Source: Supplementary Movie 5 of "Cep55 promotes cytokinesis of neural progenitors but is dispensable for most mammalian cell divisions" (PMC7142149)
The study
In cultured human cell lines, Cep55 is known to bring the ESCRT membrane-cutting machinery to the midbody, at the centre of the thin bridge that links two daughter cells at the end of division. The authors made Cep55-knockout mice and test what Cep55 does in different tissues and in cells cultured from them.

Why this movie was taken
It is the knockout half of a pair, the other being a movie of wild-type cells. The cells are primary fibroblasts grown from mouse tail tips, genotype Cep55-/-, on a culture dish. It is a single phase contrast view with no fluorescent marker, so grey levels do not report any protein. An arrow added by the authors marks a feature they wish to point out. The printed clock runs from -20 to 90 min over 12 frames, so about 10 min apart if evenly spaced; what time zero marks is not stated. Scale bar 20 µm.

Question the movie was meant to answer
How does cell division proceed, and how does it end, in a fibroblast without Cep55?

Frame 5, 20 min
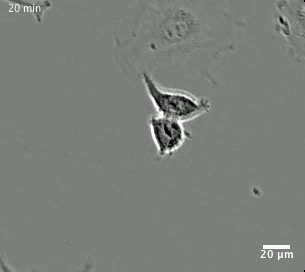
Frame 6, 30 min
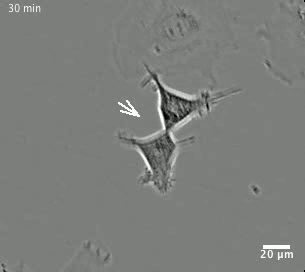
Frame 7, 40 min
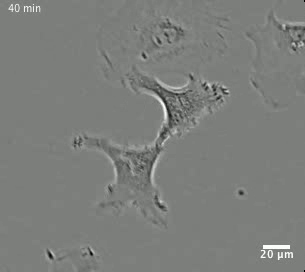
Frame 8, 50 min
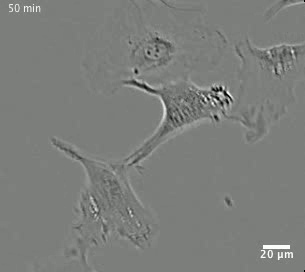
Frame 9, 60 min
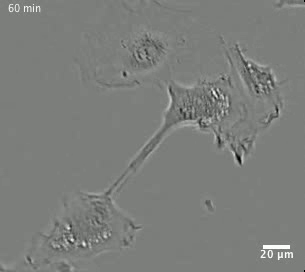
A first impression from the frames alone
A fibroblast without Cep55 separates lastingly 40-50 min after its furrow is first seen. Frames: the cell is deeply furrowed at 20 min, still joined at 60 min, parted at 70 min and still apart at 90 min, with no regression. My notes on the wild-type companion give the same interval. Established: in human cell lines Cep55 recruits ALIX and TSG101, and through them ESCRT-III. Inference: mouse fibroblasts either recruit the cutting machinery by another route or part without it. One cell per genotype at 10 min sampling cannot exclude a modest delay or occasional failures.

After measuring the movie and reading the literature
Fibroblasts lacking Cep55 still split on time
In all 4 knockout divisions followed here, mouse tail fibroblasts without the division protein Cep55 still separated from their sisters, this one 40-50 minutes after its furrow was first seen, which is what the source paper set out to show and counted in 171 such divisions.

The last act of animal cell division is to cut the thin bridge between the daughters. In human cell lines Cep55 brings the ESCRT membrane cutters there, so a cell without Cep55 might stay joined or become binucleate. In all 4 knockout divisions I followed, in 3 movies, neither happened. These are the authors' chosen examples, so the rate must come from the paper's counts.

In the main movie the cell has a metaphase plate at 10 min, a deep furrow at 20 min, and daughters joined through 60 min and apart in 3 of 3 later frames. That is 40-50 min from the first frame with a furrow, or 40-60 min from the unseen onset. The wild-type pair has the same bracket.

One test first went against a clean gap. A straight-thread scan matched bare dish, but a curved-path scan scored above its first controls. The signal is a short mark that stays put while the daughters move and joins neither. A thread fainter than about 2-3 grey levels remains possible.

The other knockout divisions part about 40, 30 and 35 min after the furrow is first seen; a Cep55-containing control takes 75-80 min. Cultures differ, so no speed difference is claimed.

The reader's inference, another ESCRT route or parting without ESCRT, is sound but untested by an unmarked movie. The paper tested it. This cell is the bottom row of Fig. 5i. Separation succeeds in 78.9% of 171 knockout and 73% of 153 control divisions, with no timing difference (P = 0.71). None of 23 knockout divisions recruited Chmp4B, and ESCRT-III depletion in knockout fibroblasts changed neither completion nor timing, although depleting MKLP1 did block division. The force that parts the bridge is open. Tension suffices in human fibroblasts and a review suggests it here, but 42 of 46 knockout divisions also part on 0.2 kPa plates.

Loss of Cep55 is not silent. Cultures have somewhat more 4N and >4N cells, acutely deleted embryonic fibroblasts are slightly more binucleate, two knockout bridges appear to last over 500 min, and another group's embryonic fibroblasts divide slowly with 17% multinucleation. The claim should therefore stay with tail fibroblasts in culture. The wild-type row of Fig. 5i also seems stamped 10 min earlier than its movie.

Verdict: real, soundly interpreted, and already the central fibroblast result of the source paper. Nothing is left as new.

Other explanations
1. ESCRT recruited by a Cep55-independent route: about 15%. Untested in this movie. Against: Chmp2B undetected at 93.1% of 133 knockout midbodies, Tsg101 not detected, Chmp4B 0 of 23 live, depletion without effect. For: about 7-9% of fixed knockout midbodies are not scored negative (near the EGFP-only background for Chmp4B), knockdown leaves traces, and a later paper says Little et al. found recruitment not absent in knockout cells.
2. Mechanical rupture by daughters crawling apart: about 40% as the force, compatible with the main explanation, untested. For: the bridge lengthens before parting; known in human fibroblasts; suggested by a review for these movies. Against: most knockout cells also part on 0.5 kPa plates and 42 of 46 on 0.2 kPa plates.
3. Hidden tether: about 5%. Straight test clean; curved test initially positive, then traced to a stationary mark not joining the daughters. Very faint threads remain possible.
4. A favourable cell from a population with a large defect: under 3%, against the 171-division count and timing plot; a small defect remains possible.
5. Residual Cep55: under 3%; no protein detected in knockout fibroblasts.

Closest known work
PMC7142149 (source; opened) is the nearest: the same cell, claim and comparison, counted; nothing is left as new.
PMC8577787 (opened): independent Cep55-/- mouse; its MEFs take longer to divide and 17% remain multinucleated, so it differs in degree and cell type.
PMC5823655 (opened): human fibroblasts held in suspension part by tension without ESCRT; they are delayed, and fail on poly-L-lysine, unlike the knockout mouse cells.
PMC9730121 (opened): review suggesting mechanical rupture for the source paper's movies.
PMC8051691 (Little et al. 2021): tried, not in the open collection; known only through PMC8577787 and PMC9730121.
PMC5058720: search result only, not opened.

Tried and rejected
Hidden tether: first line score was flawed by including cell edges and missed a 1-level spike; corrected straight scan clean; curved-path scan exceeded its first bare-dish controls and was traced to a short stationary mark, so only a tether above about 2-3 grey levels is excluded. Bridge shape difference (knockout bridge broader, wild-type thin and dark): one cell each, and MKLP1-positive midbodies occur in both genotypes, so not claimed. Genotype delay: the slowest division I followed is a Cep55-containing control (75-80 min), the knockouts 30-50 min, but movies differ in culture and n is 4 against 2, so no speed difference is claimed. Correction: my first report gave 65-75 min for that control and 57 min for Movie 9; closer frames give joined 90, parted 95, and apart by 54 min.

